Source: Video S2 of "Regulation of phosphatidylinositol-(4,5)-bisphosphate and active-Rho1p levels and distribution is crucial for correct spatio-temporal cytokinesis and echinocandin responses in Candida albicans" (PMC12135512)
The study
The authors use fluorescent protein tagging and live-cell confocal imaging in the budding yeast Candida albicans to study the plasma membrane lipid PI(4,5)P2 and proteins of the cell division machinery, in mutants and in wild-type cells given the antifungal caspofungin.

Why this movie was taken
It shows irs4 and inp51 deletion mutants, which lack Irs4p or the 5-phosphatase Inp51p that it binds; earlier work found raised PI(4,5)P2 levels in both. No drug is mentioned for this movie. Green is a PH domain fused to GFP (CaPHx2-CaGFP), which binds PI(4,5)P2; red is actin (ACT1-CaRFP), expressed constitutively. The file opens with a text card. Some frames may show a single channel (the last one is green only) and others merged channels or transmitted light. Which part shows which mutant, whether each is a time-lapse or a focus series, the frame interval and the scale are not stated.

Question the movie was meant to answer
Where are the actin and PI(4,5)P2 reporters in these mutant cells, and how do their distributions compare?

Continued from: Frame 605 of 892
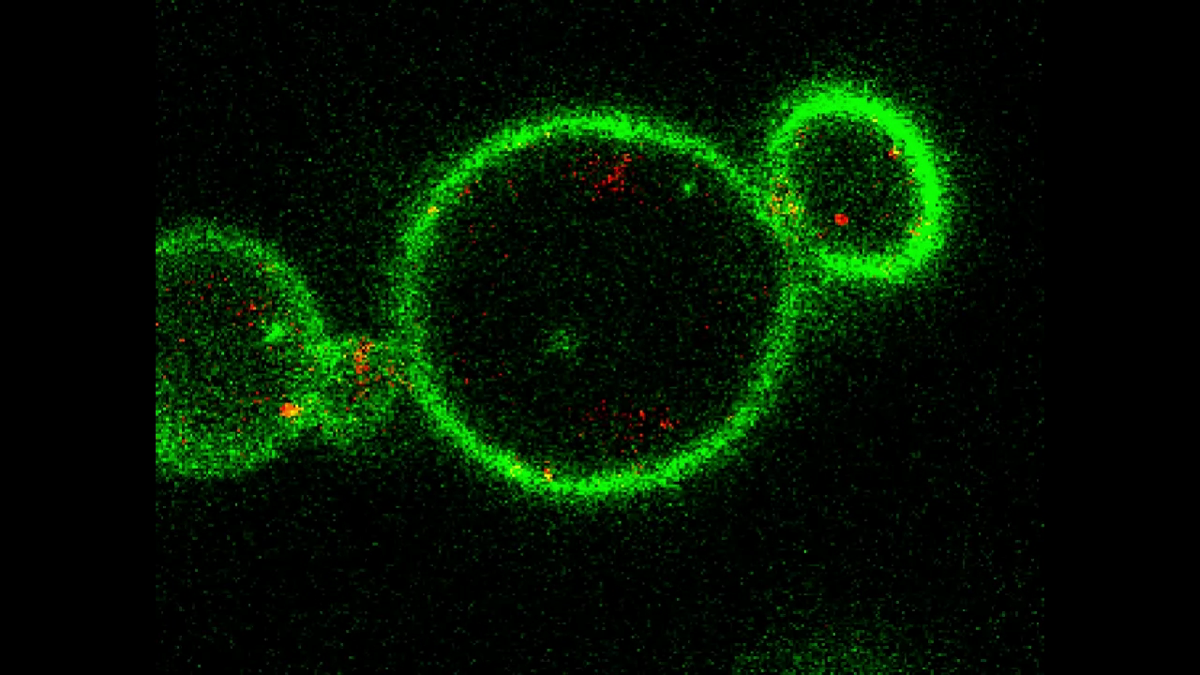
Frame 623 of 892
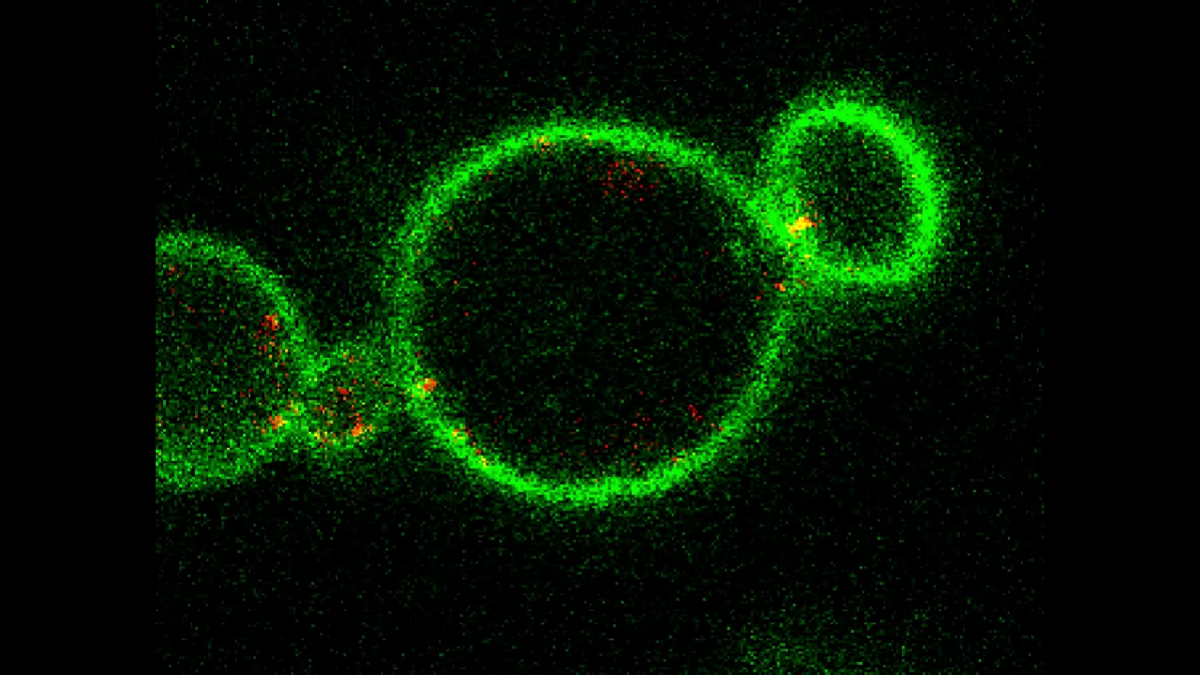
The older bud now looks committed to cytokinesis, which strengthens the earlier suggestion of a switch from growth. PI(4,5)P2 signal spans most of the neck, thickest on one side, while the bud loses its cortical and internal actin from the section. Act1-RFP instead forms a compact body overlapping the probe on the bud side of the neck, with a smaller spot toward the mother. In yeasts generally, an actin ring and then patches and secretion concentrate at the neck as new membrane and septum form. Here a single section cannot tell a ring from patches, or a finished membrane partition from a grazing view, and the change falls within one imaging step.

The internal PI(4,5)P2 bodies in the mother and neighbour disappear, fitting mobile compartments or a slight focus change. The neighbour's new bud keeps several actin spots, and the mother gains cortical actin facing it. Actin and PI(4,5)P2 therefore still meet at the neck, without a clear misplaced patch yet.

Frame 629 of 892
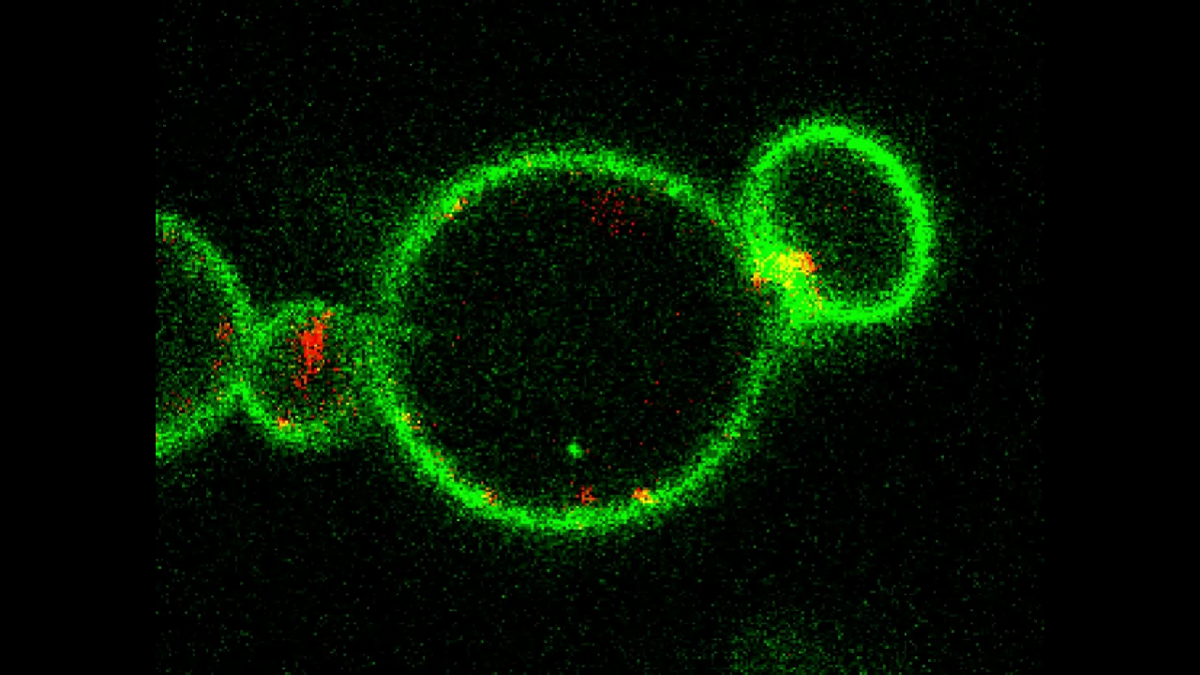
The older bud and its mother now concentrate both PI(4,5)P2 and actin at the neck, supporting cytokinesis. The probe thickens into a bright plug across the neck and bulges slightly into the bud, while Act1-RFP spreads from one compact body to a broader mass overlapping the plug, with a spot on the mother side. Two new membranes lying back to back, with actin patches on both sides, would brighten a normal yeast septum site this way. However, the plug looks bulky and uneven for a flat partition, so it could be the start of excess membrane folding at the neck. Unlike the actin-free patch of part 2a, the two signals overlap here.

The bud's outline sharpens and widens by about an eighth in this single step while the mother's stays the same, so the section probably now cuts the bud nearer its middle, and part of the plug may simply have come into view. The neighbour's bud also looks larger and rounder, through growth or the same shift. Its main actin body now lies inside the outline, not on the rim; it may be cortical patches on a surface above or below this section. A compact PI(4,5)P2 dot reappears in the mother without actin, again fitting a mobile compartment or a fold tip crossing the plane.

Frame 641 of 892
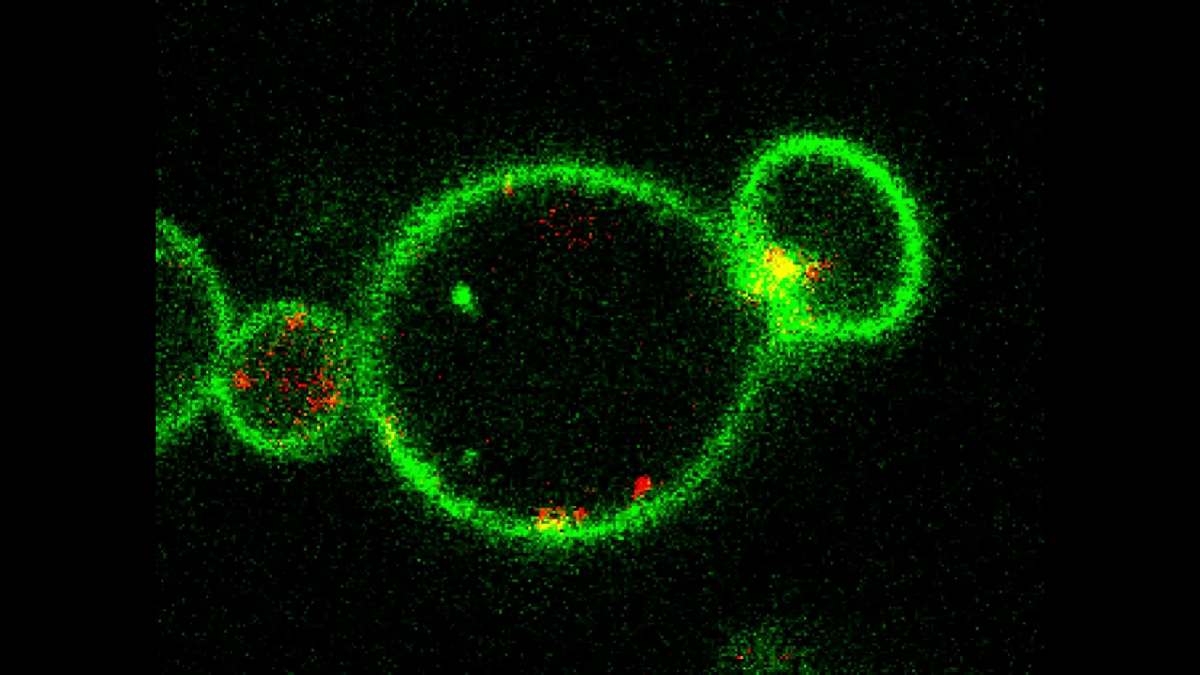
The older bud and its mother keep building PI(4,5)P2-rich membrane at the neck, and the probe-rich plug becomes thicker, now spreading toward the mother side as well. Act1-RFP condenses into a compact body within the plug, with a small spot reaching into the bud, while the separate mother-side spot is gone. A flat septum would more likely sharpen into a line, so continued thickening makes excess or folded membrane somewhat more likely. A septum tilted in this section remains possible, and ring closure cannot be distinguished from patch clustering.

A larger, actin-free PI(4,5)P2 body appears in the mother, far from the previous dot, with a fainter one near the cortex. These again suggest mobile compartments, though fold tips remain possible. The mother's membrane also thickens locally near the neighbour's bud, with little actin, while actin patches persist farther along its cortex.

The neighbour's bud disperses its central actin body into smaller spots, several near the rim, so that body was not a stable aggregate.

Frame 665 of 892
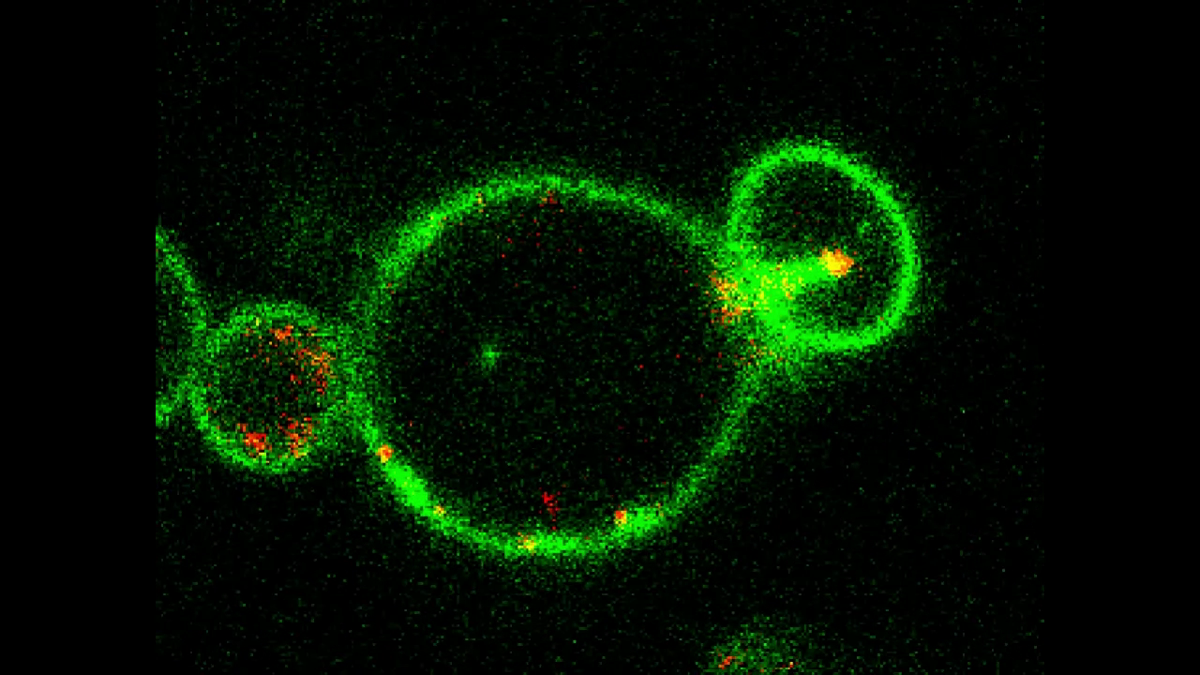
The neck now sends a finger of PI(4,5)P2-rich membrane into the older bud, so a flat or merely tilted septum no longer explains the plug. A short tongue forms first, with Act1-RFP along its inner end; it then lengthens deep into the bud with actin concentrated at its tip, while separate actin returns on the mother side of the neck. This resembles part 2a's hook and suggests actin-assisted invagination, or misdirected septal membrane growth, that does not pinch off; a fold swinging into the section could look similar. Actin covers only the tip, so most of the finger and plug lacks it.

The mother's cortex also develops brighter PI(4,5)P2 stretches, one near the neighbour's bud, with small actin spots mainly at their edges. Enriched lipid and actin are thus adjacent rather than matched. The neighbour's bud first gains actin, largely on the side facing the mother, then spreads it along its cortex, so normal patch turnover continues. The mother's internal PI(4,5)P2 body shifts, then fades without actin.

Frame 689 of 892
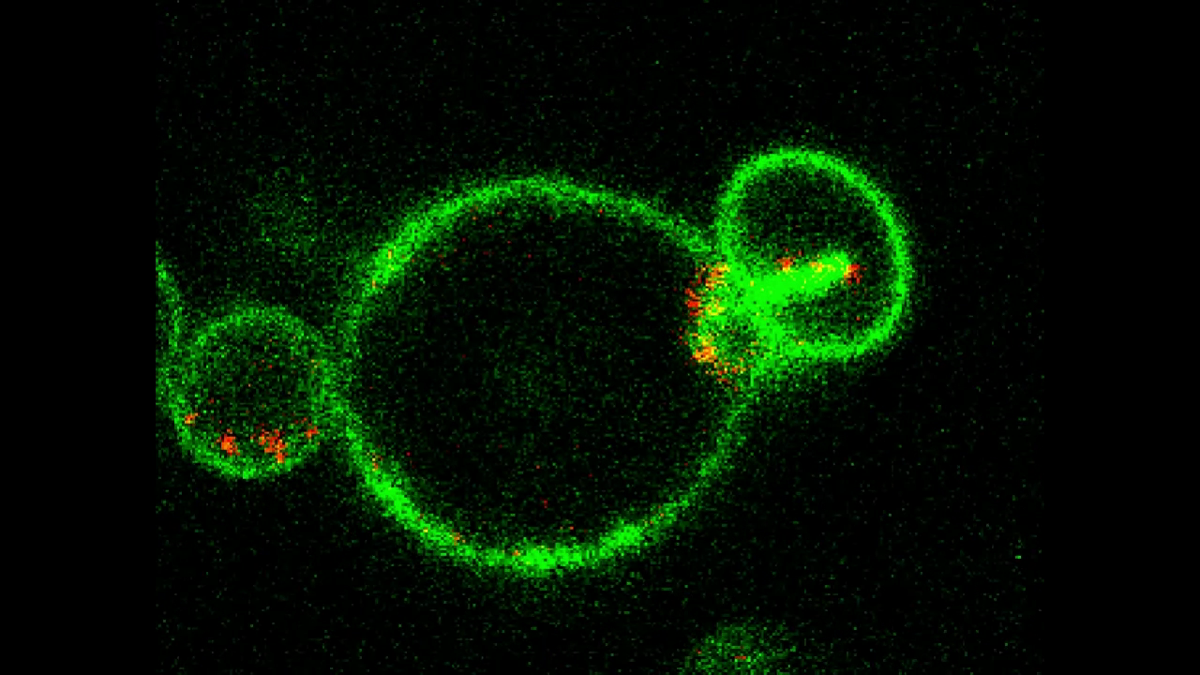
The finger of PI(4,5)P2-rich membrane in the older bud outlasts its actin cap, showing again that a fold can persist while its actin turns over. The finger stays rooted in the neck and becomes brighter and more uniform, whereas the compact Act1-RFP body at its tip shifts to one side, then breaks into small spots along that side and at the very end.

The mother side of the neck does the reverse. Actin gathers there into one body, then spreads as an arc around a new PI(4,5)P2-outlined bulge facing the mother's cytoplasm. Actin probably assembles on this fresh membrane surface in another attempt at endocytosis or septum building; a fold entering the section could look similar.

The mother's bright cortical stretches remain after their edge actin spots largely vanish, so these patches do not need visible actin to persist. The neighbour's bud regroups its actin along one part of its cortex, so turnover continues there.

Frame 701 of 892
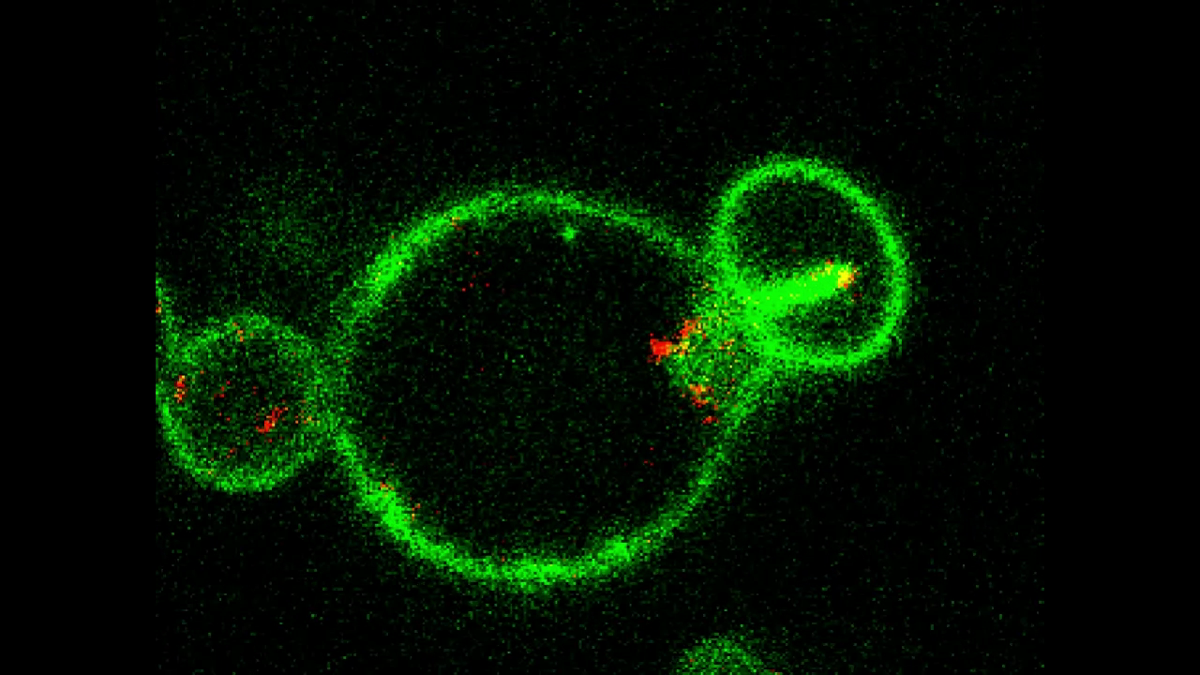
The neck now extends membrane into both cells. On the mother side, the rounded PI(4,5)P2 bulge becomes a wedge pointing deeper into the cytoplasm, and its actin arc resolves into a compact Act1-RFP body at the apex, with smaller spots along the flanks. The apical actin lies mostly just beyond the probe, as if pushing or pulling the membrane inward. The wedge's dim, diffuse probe signal suggests a sheet cut obliquely, and this single imaging step cannot exclude a fold tilting into the section.

The bud's finger stays rooted and bright, while actin is again concentrated at its tip and overlaps the probe there; the spots along its side are largely gone. As with part 2a's hook, actin returns to a persistent fold without visibly resolving it.

The mother's actin-poor cortical stretches persist, and a small actin-free PI(4,5)P2 dot appears near its cortex. The neighbour's bud redistributes actin away from its former cortical cluster, so turnover there continues.

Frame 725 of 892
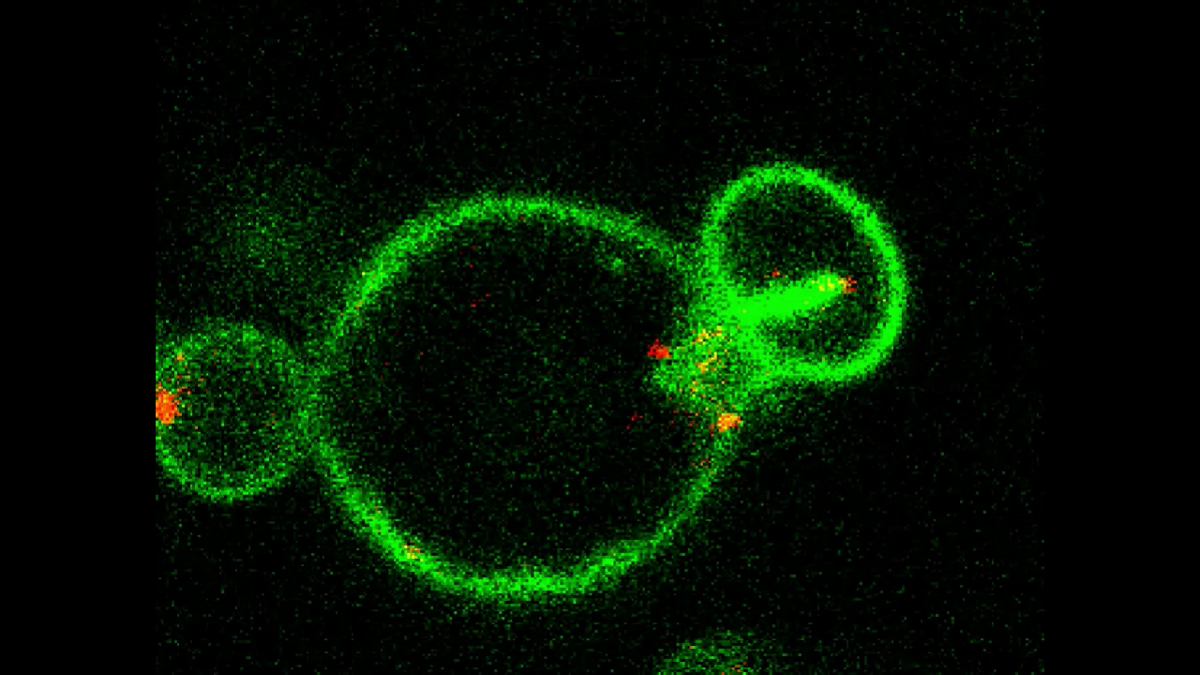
The neck keeps its PI(4,5)P2-rich folds in both cells while actin regroups around them, so the mother-side wedge was not a passing view, although its diffuse signal still suggests an obliquely cut sheet. Act1-RFP first shifts from the wedge's apex to a larger body overlapping its inner edge, with smaller spots nearby. It then divides among a compact spot just beyond the probe, scattered spots within the wedge and a new body where the mother's cortex meets the neck. This looks like successive rounds of patch assembly that fail to clear the membrane, though some patches may move through the section.

In the bud, the finger stays long and bright while actin first extends from its tip along one side, then thins to weaker spots that straddle the tip, partly on the probe and partly just beyond it.

The mother's cortical PI(4,5)P2 stretches become somewhat more even, with only small actin spots. The neighbour's bud first loses most visible actin, then shows a large body on the side facing its parent, possibly near their neck.

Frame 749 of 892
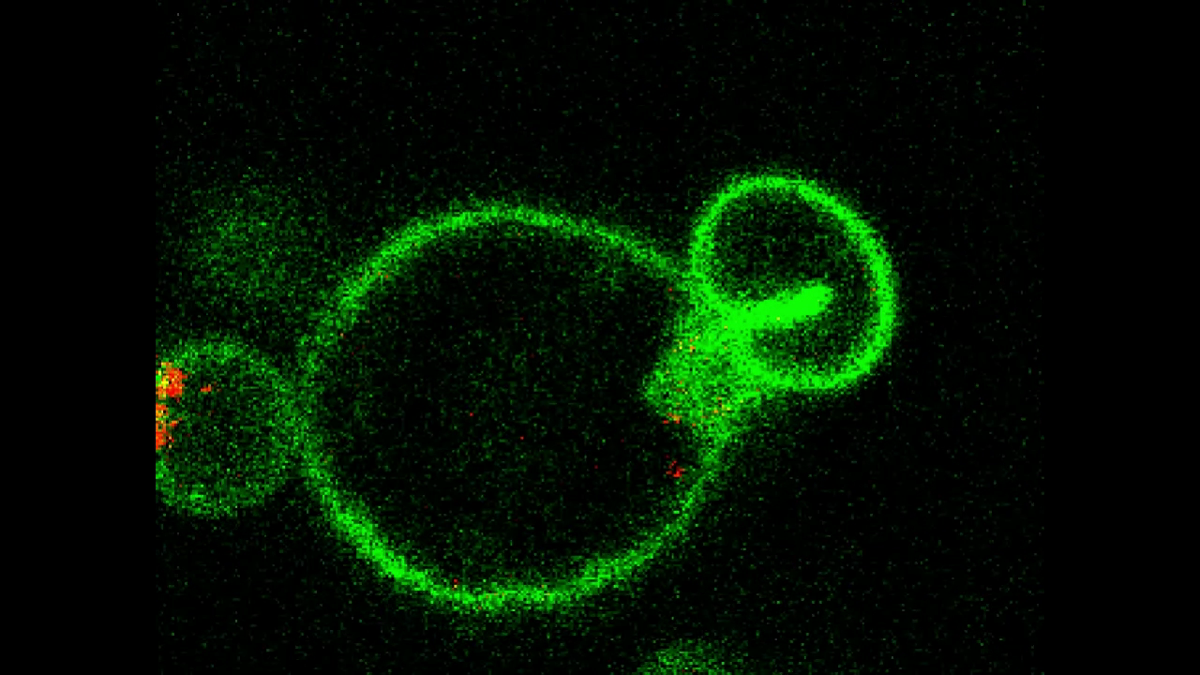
The neck folds now keep their PI(4,5)P2 with almost no actin, the clearest separation of the two so far in part 2b. The bud's finger loses the last Act1-RFP from its tip first, yet stays bright, long and rooted in the neck. On the mother side, the body at the wedge's apex goes at the same stage, while the one where the mother's cortex meets the neck persists a little longer before only scattered spots remain. The wedge itself stays and fills in more evenly with probe, as if membrane is still accumulating or more of the sheet lies in the section.

Actin in the neighbour's bud remains bright on the side facing its parent, now as two bodies, so bleaching alone does not explain the bare folds. The mother's own cortex also ends with only about a quarter of its recent actin signal, though, so actin may be falling throughout this mother and bud rather than leaving the folds alone. Probably actin patches disassemble without clearing the membrane, and these folds need no continuous visible actin to hold their shape. Actin could still lie outside this plane.

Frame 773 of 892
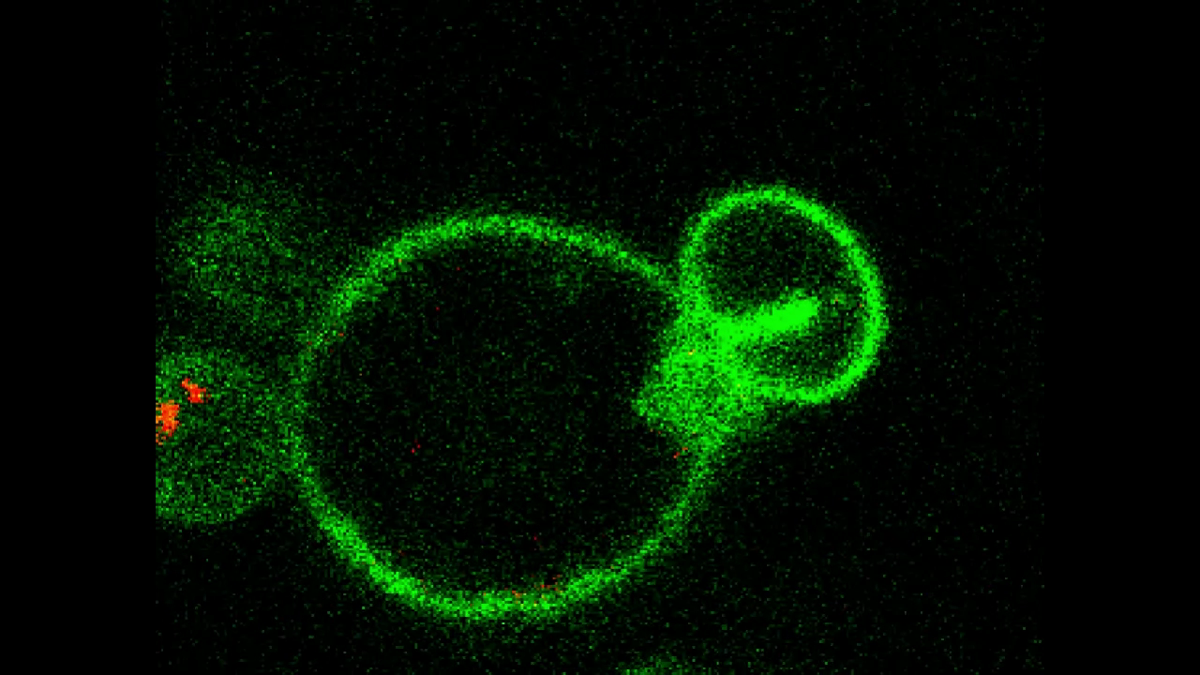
The neck folds stay in place with almost no actin, which strengthens the view that they are stable, trapped membrane. The bud's PI(4,5)P2-rich finger remains rooted, bright and nearly the same length with no Act1-RFP at its tip, and the mother-side wedge keeps its inward point and even, diffuse probe. Actin makes only a weak, brief return: a small spot overlaps the junction of wedge and mother cortex, another lies just beyond the wedge's apex, and a few dot the mother's far cortex and the bud. Nearly all are gone one imaging step later, so these are probably ordinary short-lived patches, too few or too brief to clear the folds.

The bud has not enlarged, consistent with growth having stopped while cytokinesis remains unresolved.

The neighbour's bud retains two bright actin bodies, but its rim has blurred into diffuse probe signal, so it is now cut near its surface. That slight shift in plane means some neck actin could also lie out of section.

